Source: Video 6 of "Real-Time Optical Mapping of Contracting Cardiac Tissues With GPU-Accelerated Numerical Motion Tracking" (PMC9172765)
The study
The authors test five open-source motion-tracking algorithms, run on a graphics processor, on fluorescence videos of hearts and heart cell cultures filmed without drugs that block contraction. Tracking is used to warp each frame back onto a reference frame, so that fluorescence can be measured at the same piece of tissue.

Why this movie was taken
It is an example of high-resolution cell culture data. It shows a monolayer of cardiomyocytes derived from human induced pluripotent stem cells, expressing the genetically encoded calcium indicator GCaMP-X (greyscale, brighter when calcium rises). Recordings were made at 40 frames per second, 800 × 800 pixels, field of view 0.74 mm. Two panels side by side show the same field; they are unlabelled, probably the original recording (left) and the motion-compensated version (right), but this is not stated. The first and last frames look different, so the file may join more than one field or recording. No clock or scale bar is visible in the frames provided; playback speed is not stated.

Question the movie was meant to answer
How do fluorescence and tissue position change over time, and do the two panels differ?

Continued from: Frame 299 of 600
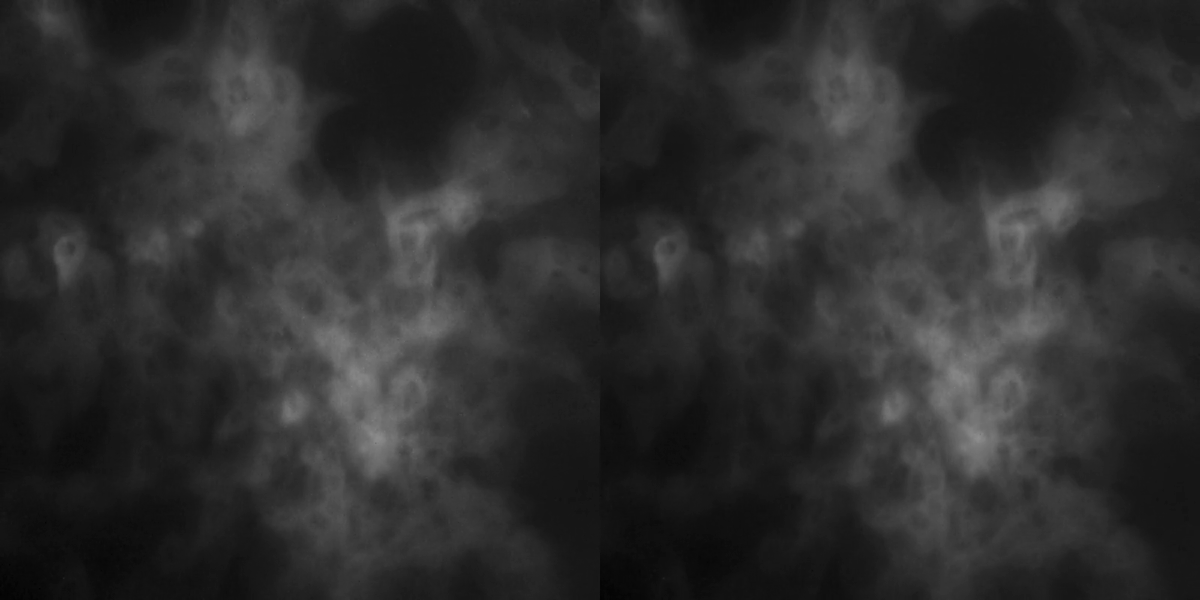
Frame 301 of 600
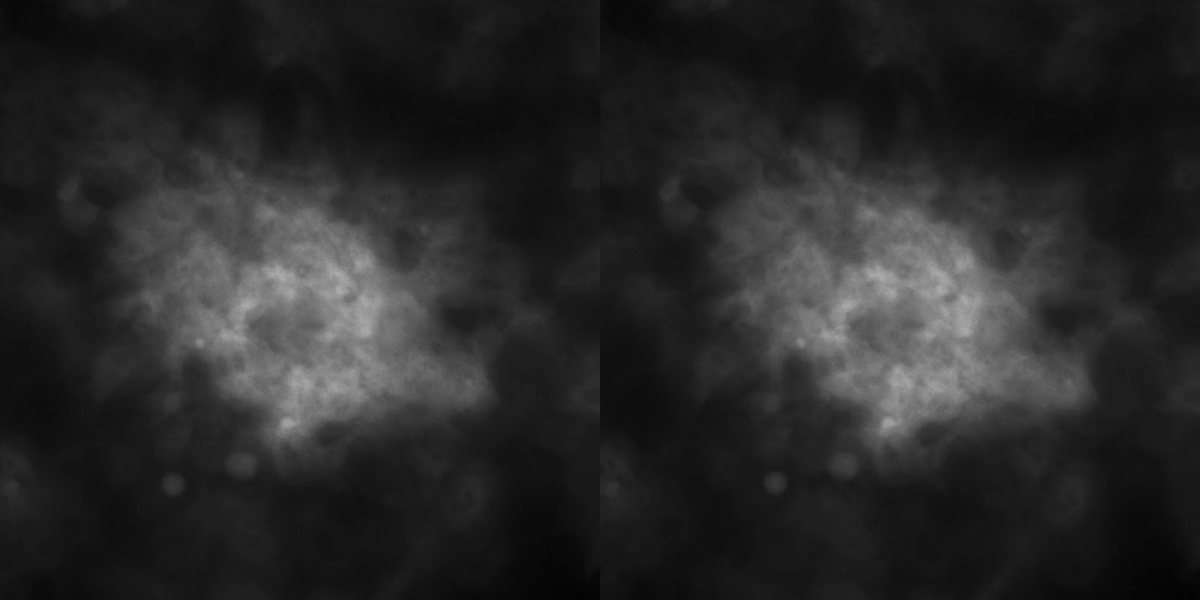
The cardiomyocytes of the first field are still clearing calcium at frame 300. At 301 the recording cuts to different tissue: none of the known landmarks (rounded gap, rectangular cell, streak) remain, so the brighter signal is not a new release and the beat count must restart.

The new field holds a compact island of reporter-rich cells within much dimmer tissue. Its haze and overlapping texture suggest several cell layers, whose out-of-focus GCaMP-X light adds together, so brightness here partly reflects thickness and expression. A brighter ring surrounds a dimmer, mottled centre many times wider than the nucleus-sized dark spots nearby; the centre may be thinner or express less indicator. Two smooth, rounded bodies beside the island could be detached or dying cells.

One frame cannot give the calcium phase, or show whether the dim surroundings beat with the island. The panels nearly match, so little displacement is evident yet; a thick cluster might pull harder on its neighbours when it contracts.

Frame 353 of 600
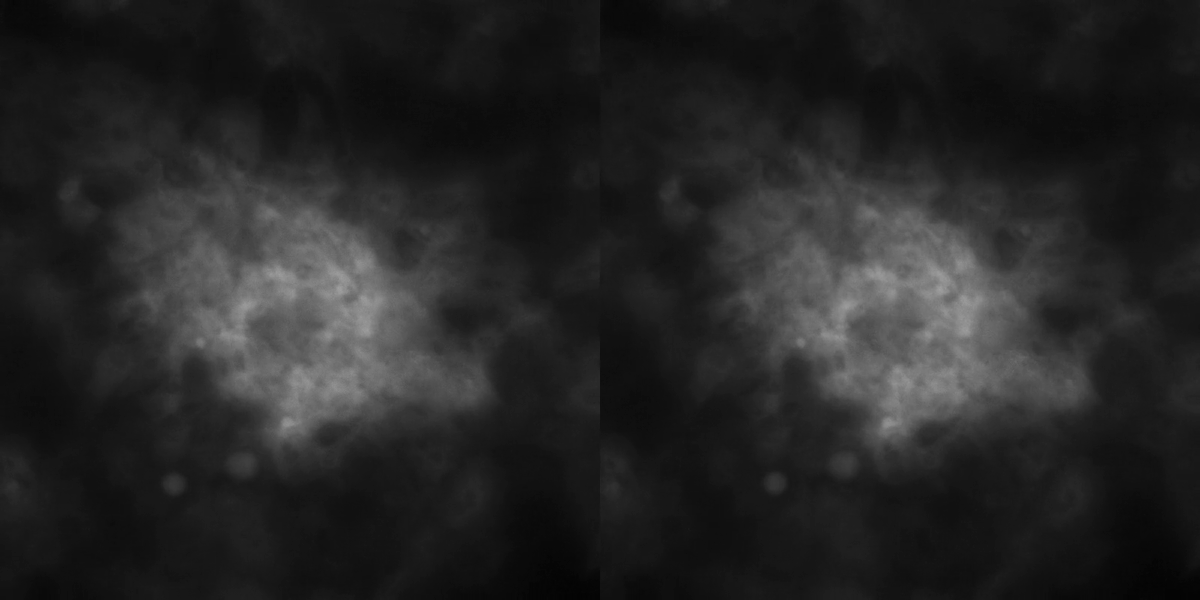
The reporter-rich island is beating: its cells finish clearing one calcium load, fire the next and shorten. GCaMP-X signal falls from 301 to a low at 320, is strong by 327, crests near 335 and returns by 353 to slightly below its level at 301. That near-repeat suggests a cycle of roughly 50 frames (about 1.2 s if playback is one-to-one), close to the earlier field's rhythm, again with fast release and slower clearance. The dim tissue around the island also brightens with local texture, so it probably shares the beat rather than only receiving scattered light.

The central cells fill in almost to the ring's brightness at 327, but are already darker than the ring by 336–344. Thinness or low expression alone, my earlier suggestion, cannot explain that; they probably release and clear calcium sooner. The two rounded bodies barely change in signal, consistent with cells outside the beat.

In the left panel the island's margin creeps about 1 µm toward its core by 320, then is pulled in to 3–5 µm by 330–336 and is back by 347. All sides converge on the core, as expected if the island's own myofilaments shorten. The right panel stays fixed, so it is probably the motion-compensated version.

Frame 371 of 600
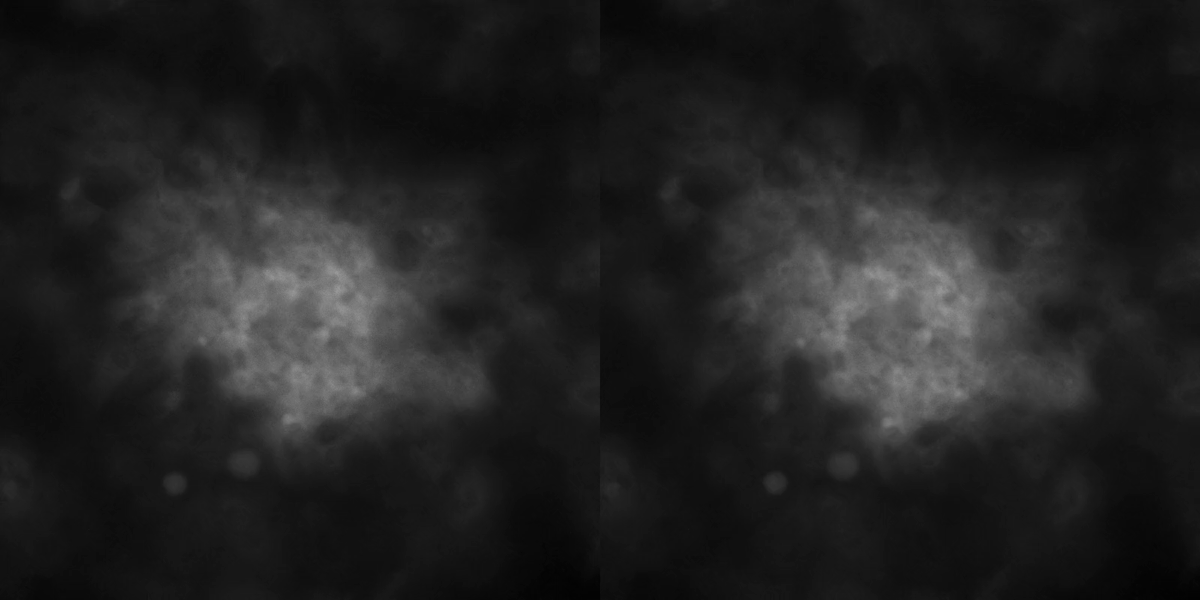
The island cells finish clearing calcium and fire their next beat. GCaMP-X signal falls through 369, then jumps by 371. Onset is therefore about 49 frames after the previous one near 320 (1.2 s if playback is one-to-one), so rhythmic release continues.

The release is uneven. At 371 the ring and core have brightened strongly, with the centre partly filling in, while the island's pointed lobe and outer flank stay dimmer than at 353. That supports earlier or faster calcium release in the core; a lag from conduction is possible, but slower cells or out-of-focus light could give the same pattern. The two rounded bodies again show no matching jump.

The island's margin moves toward its core in two steps in the left panel. It creeps inward about 1 µm from 353 to 369, while calcium is still falling, and then gains about another micrometre in the first two frames of the upstroke, as the next contraction starts. The slow part cannot be driven by new release; elastic recoil of the relaxed island, or slower neighbours letting go of it, could explain it. The right panel holds the margin nearly still, which fits motion compensation.

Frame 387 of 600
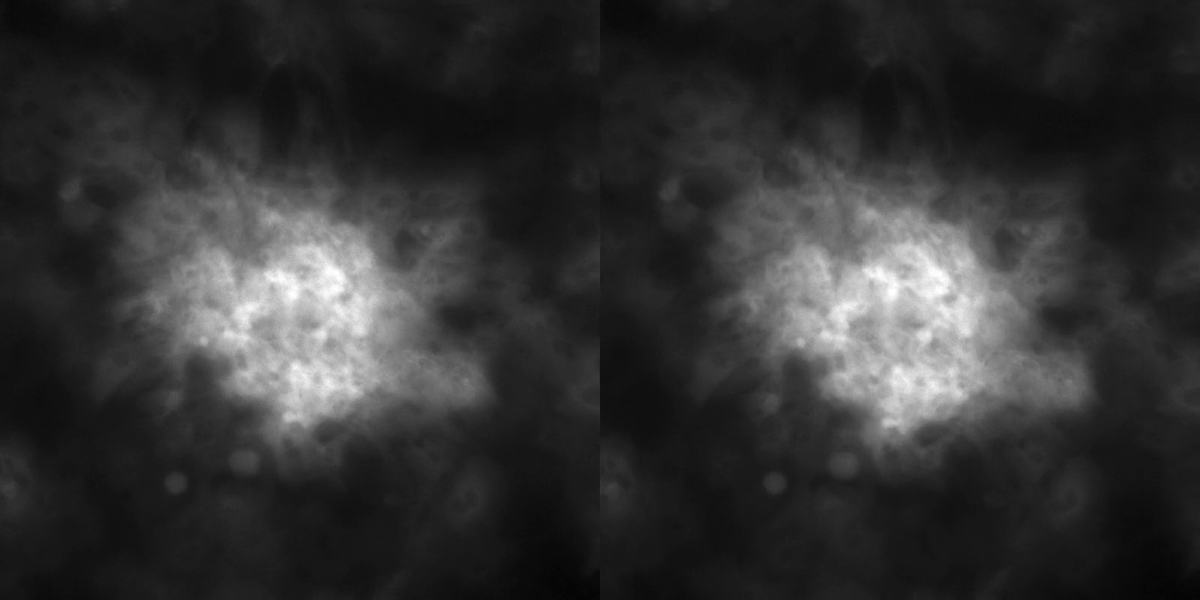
The island cells carry this beat through its calcium crest, contract and just start to recover. GCaMP-X signal climbs steeply from 371 to 376, more slowly to a maximum near 382–384, and is slightly lower by 387. If playback is one-to-one, the crest comes about 0.3 s after 371, as waning release is overtaken by SERCA and sodium-calcium exchange, smoothed by indicator kinetics; near-white display levels may flatten it.

The pointed lobe and outer flank, dim at 371, catch up and hold their signal at 387 while the ring begins to fade, which supports slower release or a later start there. In the dim surrounding tissue, a ring-shaped cell is distinct by 374–379, so these cells have their own transients rather than only scattered island light.

In the left panel the whole margin draws in on the core, reaching 3–5 µm by 382–387 and shrinking the island's area by about 5%. Motion that converges on the core is what shortening of the island itself would give; pull by neighbours would spread it. The larger rounded body beside the island is dragged about 5 µm toward it, although it does not share the transient, so it is probably carried passively. The right panel cancels this movement.

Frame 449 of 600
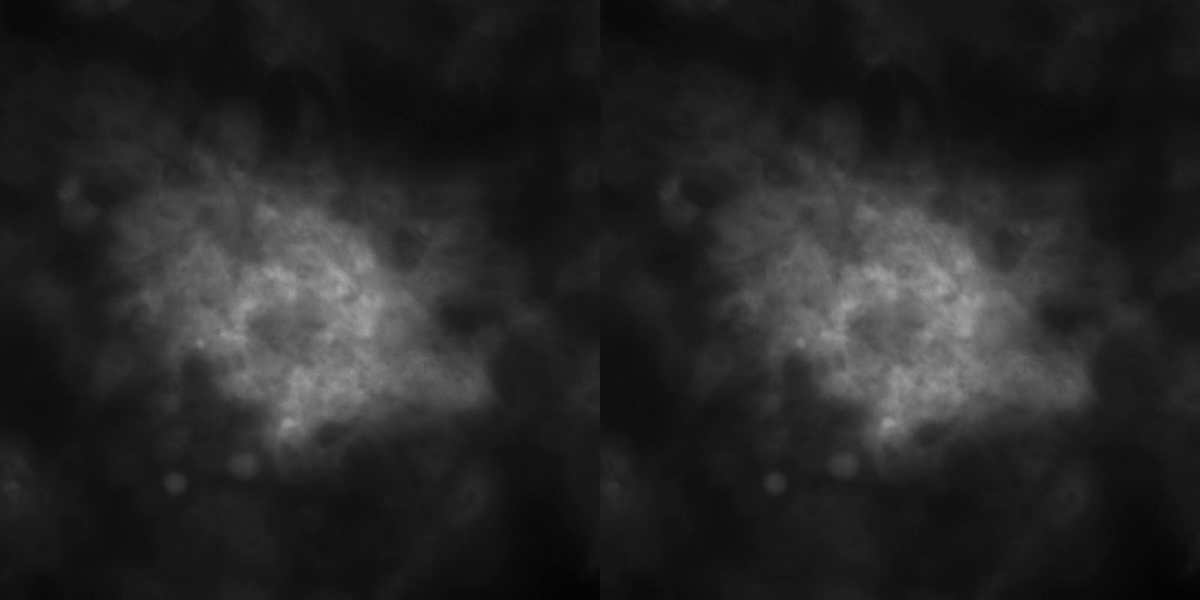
The island cells clear one calcium load, then release and begin clearing another. GCaMP-X signal falls from 387 through 408 to a low near 418, is strong again by 428, eases by 439 and drops markedly by 449. This onset, between 418 and 428, comes 47–60 frames after the last (about 1.2–1.5 s if playback is one-to-one), and the decay at 449 resembles that at 397, so the rhythm looks steady. Release again outpaces clearance by SERCA and the sodium-calcium exchanger.

The core darkens before the ring in both beats, by 397 and again by 439–449, while the pointed lobe holds its signal relatively well. Repetition favours stable regional differences in calcium handling. The rounded bodies stay nearly constant.

In the left panel, small bright markers at the island's margin lie a few micrometres farther from the core at 449 than at 387, but barely shift in the right. That fits contraction near the calcium crest and recoil as calcium falls, with the right panel motion-compensated. Both panels dim alike, so calcium still dominates.

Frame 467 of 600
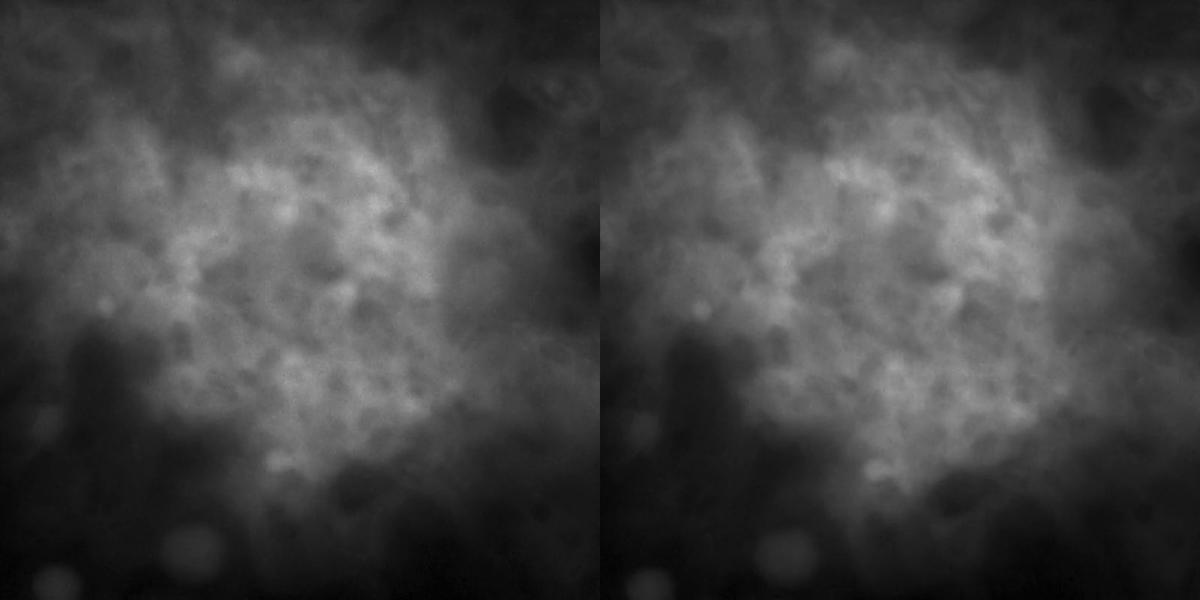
The island's cells finish clearing one calcium load, release the next and start to contract, now seen twofold enlarged after a cut. The rounded bodies and ring-like margin identify the same tissue, so its apparent expansion is not contraction. GCaMP-X signal falls from 452 to a low at 463, then jumps by 467, within 0.1 s if playback is one-to-one. The cut may skip or restart time, so this onset should not extend the beat count. The core partly fills in and small dark spots, possibly nuclei, sharpen, supporting early core release; the rounded bodies again show no comparable jump.

In the left panel, margin landmarks creep about 1 µm toward the core from 451 to 463, while calcium falls, and then move in twice as far again by 467, during the first frames of the upstroke. The fast step begins within a frame or two of release, as expected if calcium binding to troponin C lets the island's myofilaments shorten. The slow creep must have another cause: relaxed tissue recoiling elastically, or surrounding cells that clear calcium later easing their pull, are possible. The right panel holds the landmarks nearly still, as motion compensation should.

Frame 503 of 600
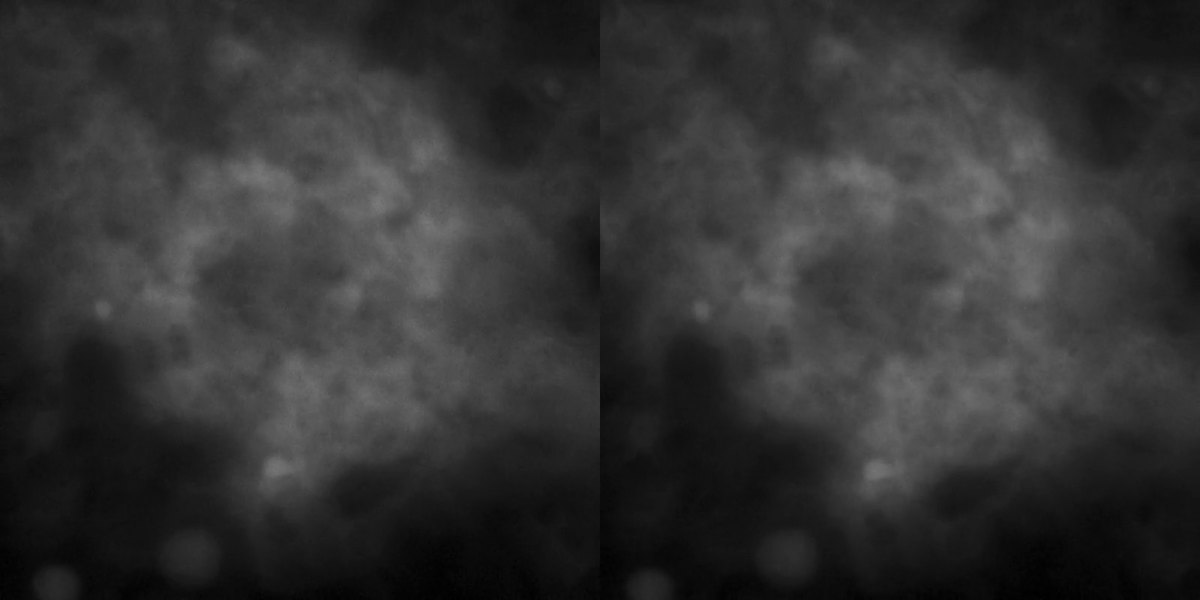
The island's cardiomyocytes carry this beat through its calcium crest and most of their recovery, and contract and relax as they do. GCaMP-X signal rises from 467 to a high near 478, then falls at every sampled step to 503, as SERCA and sodium-calcium exchange overtake release. The core fills in at the crest but is clearly darker than the ring by 491, while the pointed lobe and outer flank keep relatively more signal. This repeats the earlier core clearance at higher magnification. The rounded bodies change little in signal.

In the left panel the island closes on its core from all sides, to 3–5 µm at the margin by 473–482, about 6% of its area and more in the core. It then lets go quickly, mostly between 484 and 489 while calcium is still well above rest, and by 493 lies slightly outside its resting place. The larger rounded body is carried along, and the right panel holds everything nearly still. Movement that converges on the core and reverses as calcium falls fits the island shortening and relaxing; the small outward overshoot could be elastic rebound, or surrounding cells still pulling after the core has relaxed. The brightness change appears in both panels, so it is not mainly motion.

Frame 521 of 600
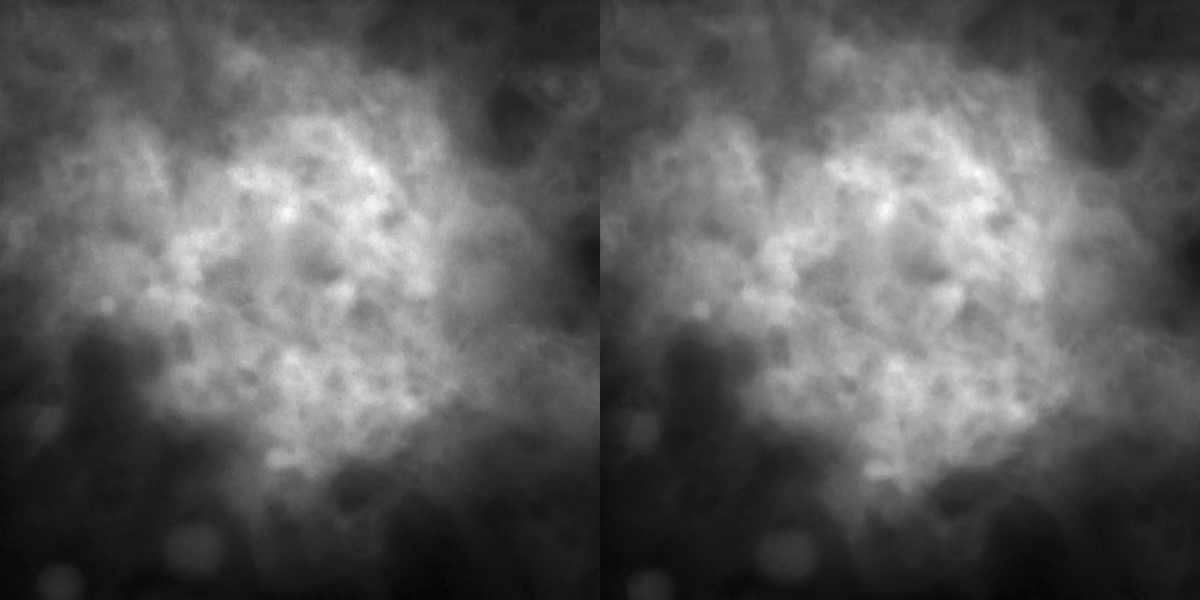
The island's cardiomyocytes finish clearing calcium and fire again. GCaMP-X signal declines ever more slowly from 503 to a low at 512, has clearly jumped by 515 and is still climbing at 521. This onset lies about 49 frames after the one at 463–464 (1.2 s if playback is one-to-one), so the rhythm and sarcoplasmic reticulum refilling hold up at this magnification. The core fills in by 515 with small dark, possibly nuclear spots, again fitting early cytosolic release there. A small cell beside the island lights up too, while the rounded bodies change little.

In the left panel, margin landmarks move toward the core and the right panel holds them nearly still. A slow creep takes them about 1 µm inward from 503 to 512, while calcium falls. A fast contraction then follows release: the inward speed jumps at 513–514, and by 521 the margin sits 3–5 µm in and the island has lost about 5% of its area. Since this fast step starts with the upstroke and converges on the core, it fits the island's own shortening. The earlier creep is probably passive, from elastic recoil or from surrounding cells relaxing later than the core.

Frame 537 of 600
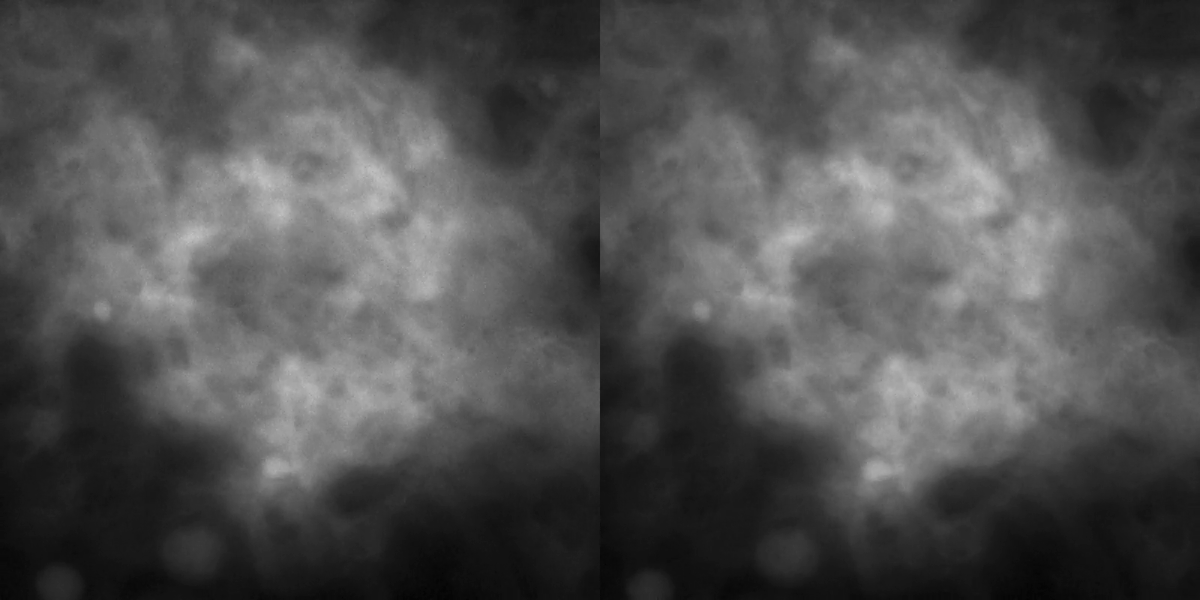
The island's cardiomyocytes carry this beat through its calcium crest and into recovery. GCaMP-X signal climbs from 521 to a high at about 524–528, eases by 529–532, then drops quickly through 534 and 537, as SERCA and sodium-calcium exchange overtake release. The crest falls about 14 frames after onset (0.35 s if playback is one-to-one), much as in the previous beat. The core again empties first, already darker than the ring by 534, while the rounded bodies change little in signal.

In the left panel, margin landmarks stay 3–5 µm toward the core through the crest, then move outward nearly all the way, mostly between 532 and 537; the right panel holds them nearly still. The island is smallest around 527–529, a few frames after the calcium crest, by about 6% of its area and roughly 9% in the core. The previous beat showed the same outward step at a similar delay after onset, so movement is locked to the calcium cycle. Tissue that closes on the core at high calcium and opens as calcium falls is shortening and relaxing itself, with force trailing calcium slightly.

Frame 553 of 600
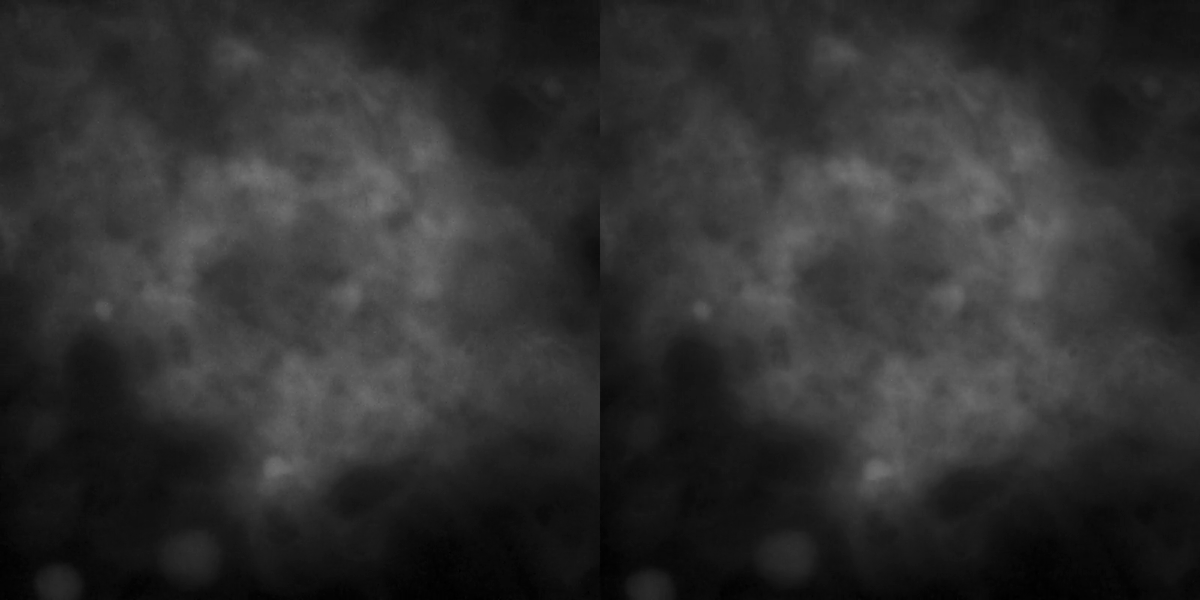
The island's cardiomyocytes are in the clearing limb of the beat that began around 512–515. GCaMP-X signal falls at every sampled step, steeply to about 545 and more gently to 553, with no new release. As cytosolic calcium runs down, SERCA and the sodium-calcium exchanger probably remove it more slowly, with indicator unbinding adding to the tail. If playback is one-to-one, 0.4 s passes here and recovery is still unfinished about 1 s after onset.

The ring, which held its signal longer than the core, now loses most in absolute terms, so the gap between them narrows. A small cell at the core's edge fades less and stands out by 548–553, suggesting slower clearance or more calcium-independent fluorescence. The rounded bodies barely change.

In the left panel, margin landmarks stay near their outward positions, with perhaps a micrometre or two of inward drift by 553. The main mechanical step was therefore over while calcium was still falling. This fits force dropping once troponin C unloads sufficiently, though indicator lag could exaggerate the offset.

